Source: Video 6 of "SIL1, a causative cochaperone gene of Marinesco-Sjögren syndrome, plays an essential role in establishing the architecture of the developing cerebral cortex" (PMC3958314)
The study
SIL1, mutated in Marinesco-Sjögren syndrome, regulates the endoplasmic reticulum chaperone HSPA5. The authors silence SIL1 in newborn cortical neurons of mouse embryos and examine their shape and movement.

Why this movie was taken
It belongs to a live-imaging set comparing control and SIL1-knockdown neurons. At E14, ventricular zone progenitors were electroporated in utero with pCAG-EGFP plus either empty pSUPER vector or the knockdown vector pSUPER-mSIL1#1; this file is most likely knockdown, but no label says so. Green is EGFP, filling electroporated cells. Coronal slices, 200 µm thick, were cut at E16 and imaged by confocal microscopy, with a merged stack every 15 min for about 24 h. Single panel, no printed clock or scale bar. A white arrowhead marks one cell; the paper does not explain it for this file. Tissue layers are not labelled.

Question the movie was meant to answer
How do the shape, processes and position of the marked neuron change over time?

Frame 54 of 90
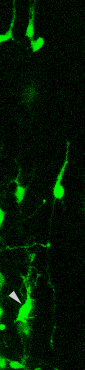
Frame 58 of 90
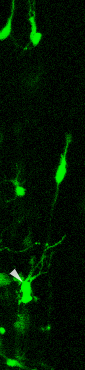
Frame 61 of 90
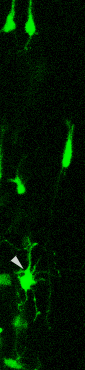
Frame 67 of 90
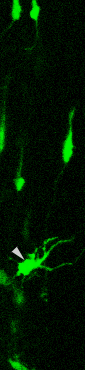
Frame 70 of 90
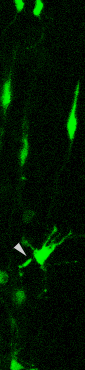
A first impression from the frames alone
Soma advance may regenerate multipolarity: the cell body moves up to an unpruned fork, so trunk branches become separate primary processes. Seen: the arrowed neuron repeatedly passes from a trunk with a forked tip to a soma with branches radiating directly from its front (54-56 to 59, 62 to 64, 82-84 to 86-87). At least two of these changes accompany soma advance. Its forked neighbour instead loses one branch before moving on (28-33), and the larger neuron's side branch disappears as it climbs (46-51). Inference: the arrowed cell may not fail to polarise from scratch. It may move before pruning, and so reset its own polarity at each jump. This would join two problems the notes treat separately, unstable leading processes and intermittent jumps. New branches could also form independently after each jump.

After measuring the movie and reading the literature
Cell body reaches forks; reset not shown
In one SIL1-knockdown neuron the cell body closed on a fork in its leading process in two of three changes to a many-armed shape, but two neighbours and one control neuron also appeared to reach a branch before losing it, so a knockdown-specific reset is not shown.

The test that would decide this claim, matched counts of fork arrivals in control and knockdown cells at fast imaging, cannot be run on these movies; cause is untested. The movie follows one SIL1-knockdown neuron stranded where the intermediate zone meets the cortical plate. It is the paper's Video 4: its frames match the lower row of Fig 9D. The first reader proposed that the cell body climbs to an unpruned fork, turning trunk branches into separate processes and resetting polarity at each jump.

In 2 of the 3 named events the soma closes on the fork. At 55-59 it advances about 20 pixels while the fork, itself moving pialward, comes from about 14 to 7 pixels from its centre; the right branch is followed through 58. At 82-87 it closes on a nearly steady fork, but a sideways process already left the soma. At 62-64 the claim fails: the soma moves only about 4 pixels, the fork stays more than 20 ahead, and new processes sprout from the flank as the old trunk thins. Over 45 intervals step size does not significantly predict gain of processes (rho 0.23, p 0.13), though the counter is coarse.

The comparison cells oppose the reader's contrast. In 2 of 2 clear neighbours the soma seems to reach its side branch before that branch is lost: frames 29-37 and 47-50. In 1 of 2 arrowed control neurons, that of Video 3, the soma sits at a V-shaped fork with two mostly similar branches at 41-45, the right dims at 47-49, and the soma moves up the left. This is likely, not certain: the right branch runs in line with the cell above, the left branch is young, and the soma pauses at 41-47 instead of advancing. The other control, Video 5, only absorbs a short twig; Video 6 could not be scored.

So arriving at an unpruned fork is probably ordinary here. That the arrowed cell differs by not resolving the fork afterwards is my inference from one neuron.

The paper reports irregular movement for Video 4 and multipolar-like/bipolar alternation for Video 6; the text passages read and Fig 9 do not follow forks. Fig 4 and sd9-sd15 were not opened. Branched leading processes after Cdk5, p35, FGF13 or LKB1 loss are reviewed in PMC4231986; interneuron branching with somal translocation is described in PMC7642122. Sound conclusion: in this neuron soma advance accompanies some multipolar episodes, is not required for all, and is not shown to be specific to knockdown.

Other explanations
1. Reader's claim: moving before pruning resets polarity at each jump. For: A, and C in part. Against: B; 2 of 2 clear neighbours; 1 likely control; no significant step-process relation. About 12%. The control evidence against it weakens if the right branch belongs to another cell.
2. All later processes are new and the fork is irrelevant. For: B; extra side processes at 58-59 and 86-87. Against: right branch followed 55-58; fork distance closes in A and C. About 13%.
3. Projection or saturation artefact merging soma and trunk base. For: saturated GFP, single projection. Against: the soma centre shifts about 20 px in A and fine branches are resolved. About 6%.
4. Another cell type that normally migrates with many processes; no markers. About 4%.

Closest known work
Nearest: PMC3958314 (opened at passages): same movie; multipolar/bipolar alternation reported for Video 6. Left as new: only the frame-level description that soma closes on the fork in 2 of 3 events in one neuron.
PMC4231986 (opened at passages): review; Cdk5-, p35-, FGF13- or LKB1-deficient neurons; branched leading processes in the CP, read there for Cdk5 as a problem stabilising one leading process. Same class of phenotype; no fork tracking in passages read.
PMC7642122 (opened at passages): interneurons branch by tip splitting or side branches and propel the soma in the selected direction. Same mechanics, different cell type; no reset to multipolarity in passages read.
PMC5550468 (opened at passages): IGF-1R knockdown neurons stay multipolar; no fork tracking in passages read.
PMC3904877, PMC4164783, PMC6513894, PMC12524979: search openings only, not opened.

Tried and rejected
Ring counts and geodesic shell counts fluctuate with threshold, so fork positions rest on gridded enlargements read by eye, by one reader not blind to the claim. Aspect ratio against step: nothing (rho -0.06, p 0.71). The control row-by-row fork finder takes background for a fork in some frames (for example 36-38) and is not used alone; branch brightness at 39-50 was used with images. Several Video 5 shell counts locked onto other cells. No matched scoring of fork arrivals across cells was done.

